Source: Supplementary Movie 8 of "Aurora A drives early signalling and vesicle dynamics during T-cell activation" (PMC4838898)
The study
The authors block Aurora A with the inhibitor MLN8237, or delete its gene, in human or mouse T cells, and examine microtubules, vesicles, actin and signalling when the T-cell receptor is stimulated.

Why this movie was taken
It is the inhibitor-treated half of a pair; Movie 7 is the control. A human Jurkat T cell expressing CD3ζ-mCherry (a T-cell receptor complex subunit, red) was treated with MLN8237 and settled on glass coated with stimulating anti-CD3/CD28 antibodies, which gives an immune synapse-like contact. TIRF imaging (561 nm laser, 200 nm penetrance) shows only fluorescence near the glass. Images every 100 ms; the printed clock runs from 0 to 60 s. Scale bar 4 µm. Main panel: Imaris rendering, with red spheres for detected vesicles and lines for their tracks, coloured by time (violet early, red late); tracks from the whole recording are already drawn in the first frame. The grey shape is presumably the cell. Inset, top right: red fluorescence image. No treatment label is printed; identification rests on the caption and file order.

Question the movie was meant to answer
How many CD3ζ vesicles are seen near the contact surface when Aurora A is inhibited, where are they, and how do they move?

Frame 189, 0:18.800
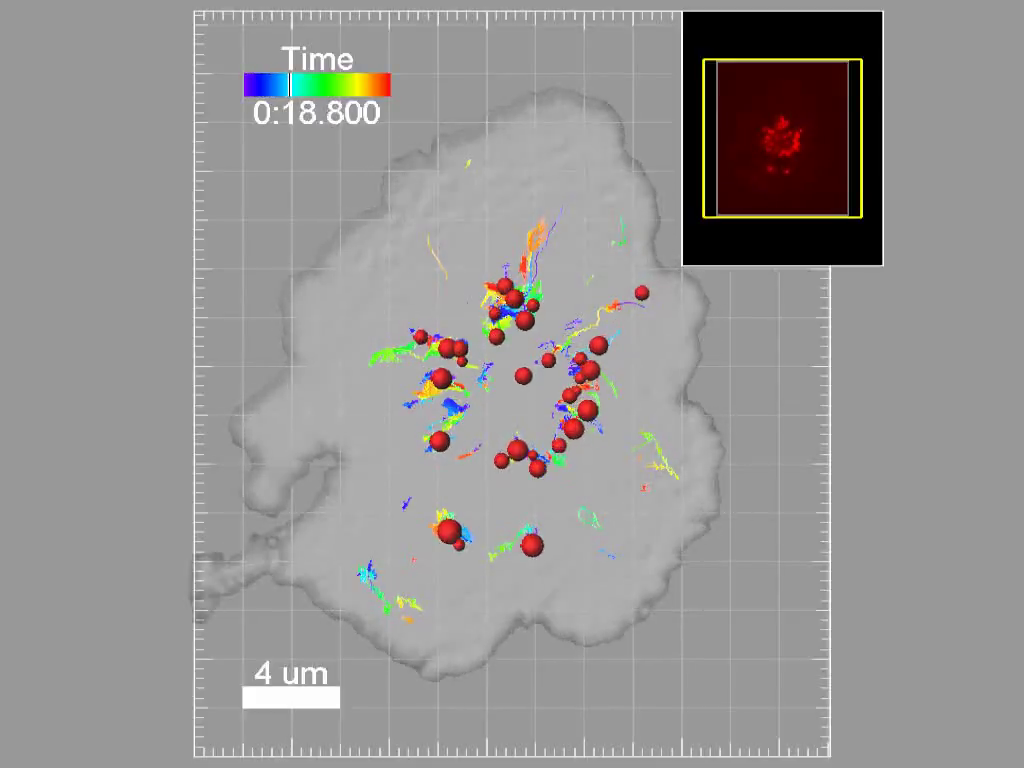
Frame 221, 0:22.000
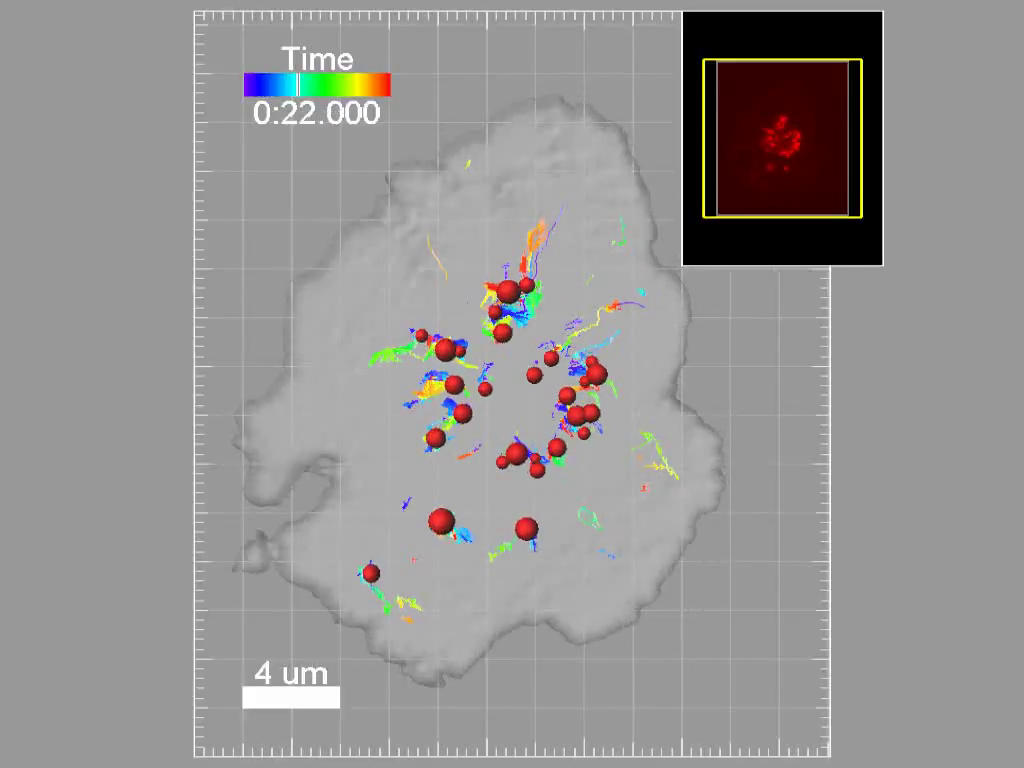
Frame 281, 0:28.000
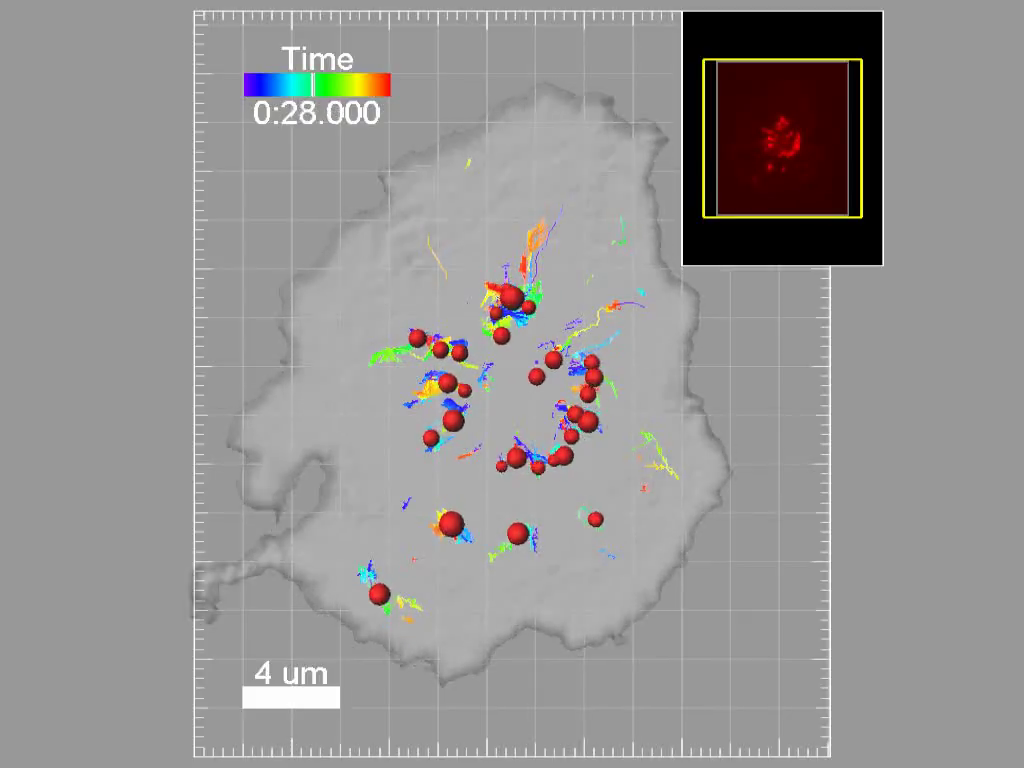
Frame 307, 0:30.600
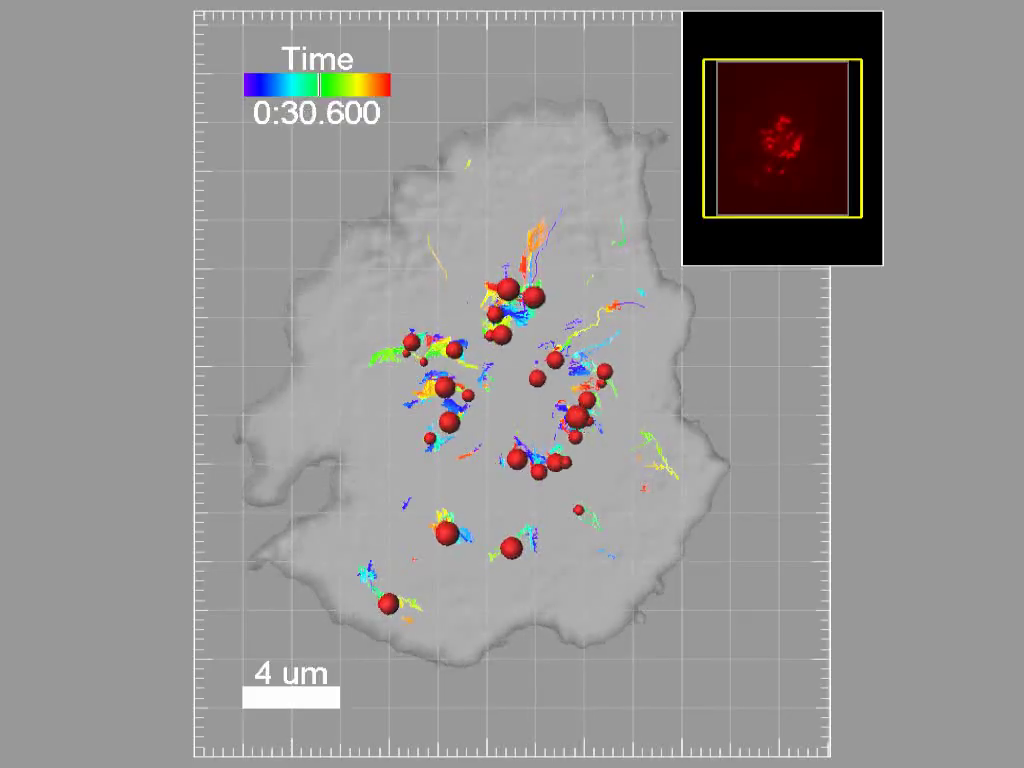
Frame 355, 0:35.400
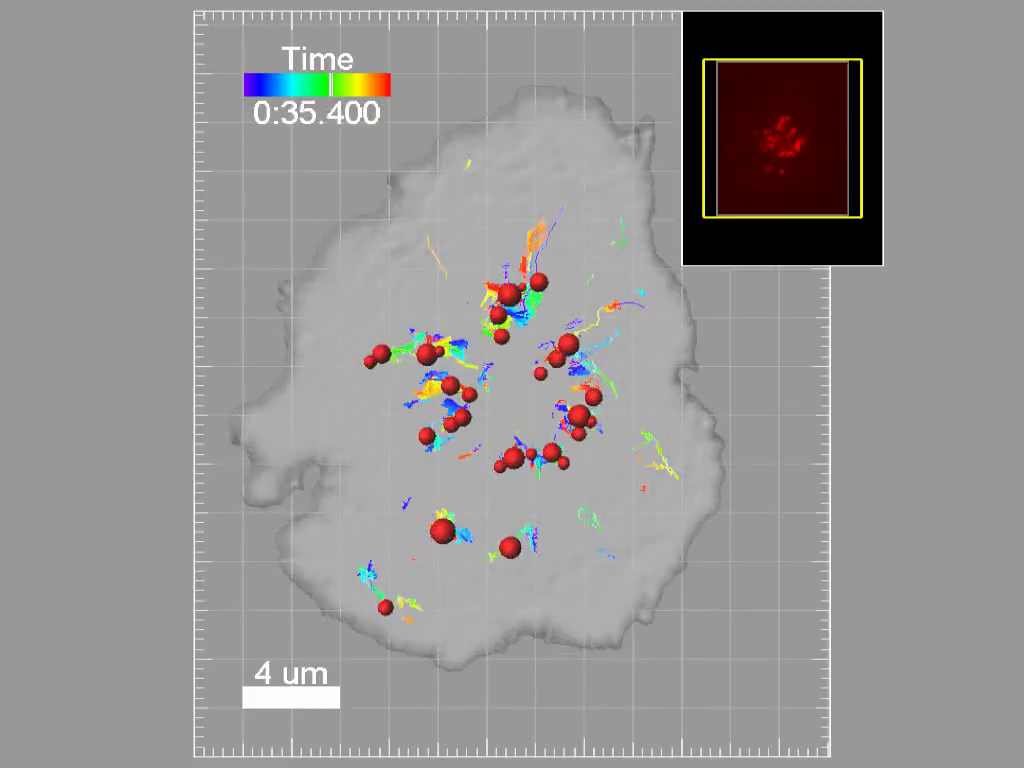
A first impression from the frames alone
CD3ζ vesicles tend to look larger when out and smaller when inward, as if their tracks slope away from the glass toward the centre. Seen: the fast excursion at 14.2–15.8 s grows outward and shrinks on return. The upper-right excursion is large near its turn at 17.2 s. The right-margin vesicle grows as it moves out after 38.4 s and shrinks as it backs up by 48 s. The left-flank returner shrinks before it is lost by 45.6 s, and the vesicle parked outside the upper-right flank stays large to 60 s despite overall fading. The inward run at 49.0–49.6 s is lost before reaching the ring. Established: evanescent excitation falls steeply with height. Inference: the tracks may rise toward a raised centrosome or organelle, so the empty centre could hold vesicles that are too high to see rather than none. A counterexample is the lower vesicle that shrinks while drifting outward. Crowding in the ring could also split spots into smaller spheres.

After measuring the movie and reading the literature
Larger drawn spheres do not show sloping tracks
In one inhibitor-treated cell, some tracked receptor vesicles are drawn larger when they are far from the centre, but their fluorescence usually does not brighten there, so the drawn size is not good evidence that the tracks slope away from the glass.

In TIRF, a vesicle rising from the glass should dim. The first reader saw spheres larger when out and smaller when in, and inferred tracks that climb toward the centre of the CD3 zeta ring. Height itself cannot be tested here: there is one TIRF angle, a small compressed inset, and no Imaris settings in the Methods passages read. I measured the spheres and the fluorescence beneath them in this one inhibited cell.

Size first. Four of six named events look as described, the parked vesicle partly, and the inward run was not confirmed. Six of six isolated tracks covering more than 1.2 um have larger spheres outward (uncorrected p=0.031, one of 12 subsets), but across all moving tracks it is 36 of 70 (p=0.69), and in the control cell 76 of 164. So this is a feature of selected excursions, not of the cell's vesicles in general.

Brightness does not follow it. Of the same six tracks, three dim clearly outward, one of them at the noise floor, and three show little change. The parked vesicle keeps an 11-12 px sphere while its contrast falls from 97 to 19 in 16 s, when the global trend predicts 15%. The left returner brightens inward until neighbours close in. Only the upper excursion has a weak brightness peak when out.

Several results go against a simple display explanation. Sphere size does depend on contrast, which height would alter. Crowding matters mainly when spheres touch (50 of 59 tracks larger when alone), where my own fit may be cut; with a clear gap the effect is 0.2 px (33 of 47). In neighbour-free frames, four of the six long tracks still enlarge outward. I therefore hold the detection and selection reading at only about 55%. The slope idea gets 15%: ring-zone brightness rises outward with two choices of centre but not a third. A reverse slope is as likely.

The ring's middle is not dark: about 51 units above background where ring blur predicts 3. Deeper CD3 zeta, surface receptor, scatter or compression could all do this.

The paper already says vesicles enter and leave the TIRF plane and move toward a central centrosome; it plots only track number and speed. Figs 2 and 3 and Supplementary Fig. 2 concern microtubules and centrosome position. Rising microtubules have been measured in COS-7 cells. What is left as new is untested.

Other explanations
1. Tracks slope up toward the centre: about 15% as the main cause. For: upper excursion has a weak C peak when out; spheres within 1.5 um of the centre are smaller and dimmer (7.3 px, C 36, against 8.9 and 61 in the ring); in the ring zone C rises outward in 21/36 tracks (p=0.024) or 19/28 (p=0.006) with two centres, but 12/30 (p=0.30) with the third. Against: 3/6 isolated long tracks dim outward and none brightens clearly; over all moving tracks C rises outward in 36/70 (p=0.42).
2. Reverse slope, vesicles higher when out: about 15%. For: parked, upper-right and right-margin tracks; with one of three centres, C outside the ring falls in 26/39 (p=0.011). Against: not significant with the other two centres. Ring light or merged neighbours could inflate the inner value.
3. No common cause, noise and selection of memorable events: about 15% alone, and likely a contributor to the main reading (36/70).
A separate question is whether the centre is empty. It is not dark: haze is 51 units above background where the blur model predicts 3, and 7-9 at 5-5.5 um from the centre in every quadrant. Surface receptor, deeper CD3 zeta, scatter and codec spread are not separated.
Drift and repeated frames: centroid moves about 1.5 inset px over the recording; no identical consecutive frames.

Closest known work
PMC4595625 (opened, nearest): two-wavelength TIRF in fixed COS-7 cells; microtubules lie at 0-100 nm near the edge and rise toward the cell centre. Same geometry as proposed; differs in cell type, object (microtubules) and in measuring height directly. Left as new: nothing established, since the slope is not shown here for CD3 zeta vesicles.
PMC4838898 (opened, source): vesicles enter and leave the TIRF plane and some move to a central centrosome; no relation to radius.
PMC4448150 (opened): vesicular CD3 zeta moves to the synapse with the centrosome in cytotoxic T cells; no TIRF height profile in passages read.
PMC5964120 (opened): VAMP7/LAT vesicles by TIRF and TIRF-SIM on microtubules; no radial height profile in passages read.

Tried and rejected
Colour and distance-transform segmentation misplaced circles; replaced by template matching. Raw brightness replaced by spot minus annulus. A check stopped on a code error after its table; a check returned nothing and was rerun lighter. Three ring centres were tried and the zone-wise brightness slopes are not robust to them. A neighbour test by distance alone looked strong (42/46 main, 39/53 control larger when alone), but shrank to +0.2 px once touching spheres were excluded (33/47 main; 40/66 control, p=0.075), so my earlier emphasis on crowding was dropped. The C measure follows sphere size in isolated spots (Spearman 0.49 main, 0.51 control), so it is not blind, but it fails for the faint right-margin vesicle.

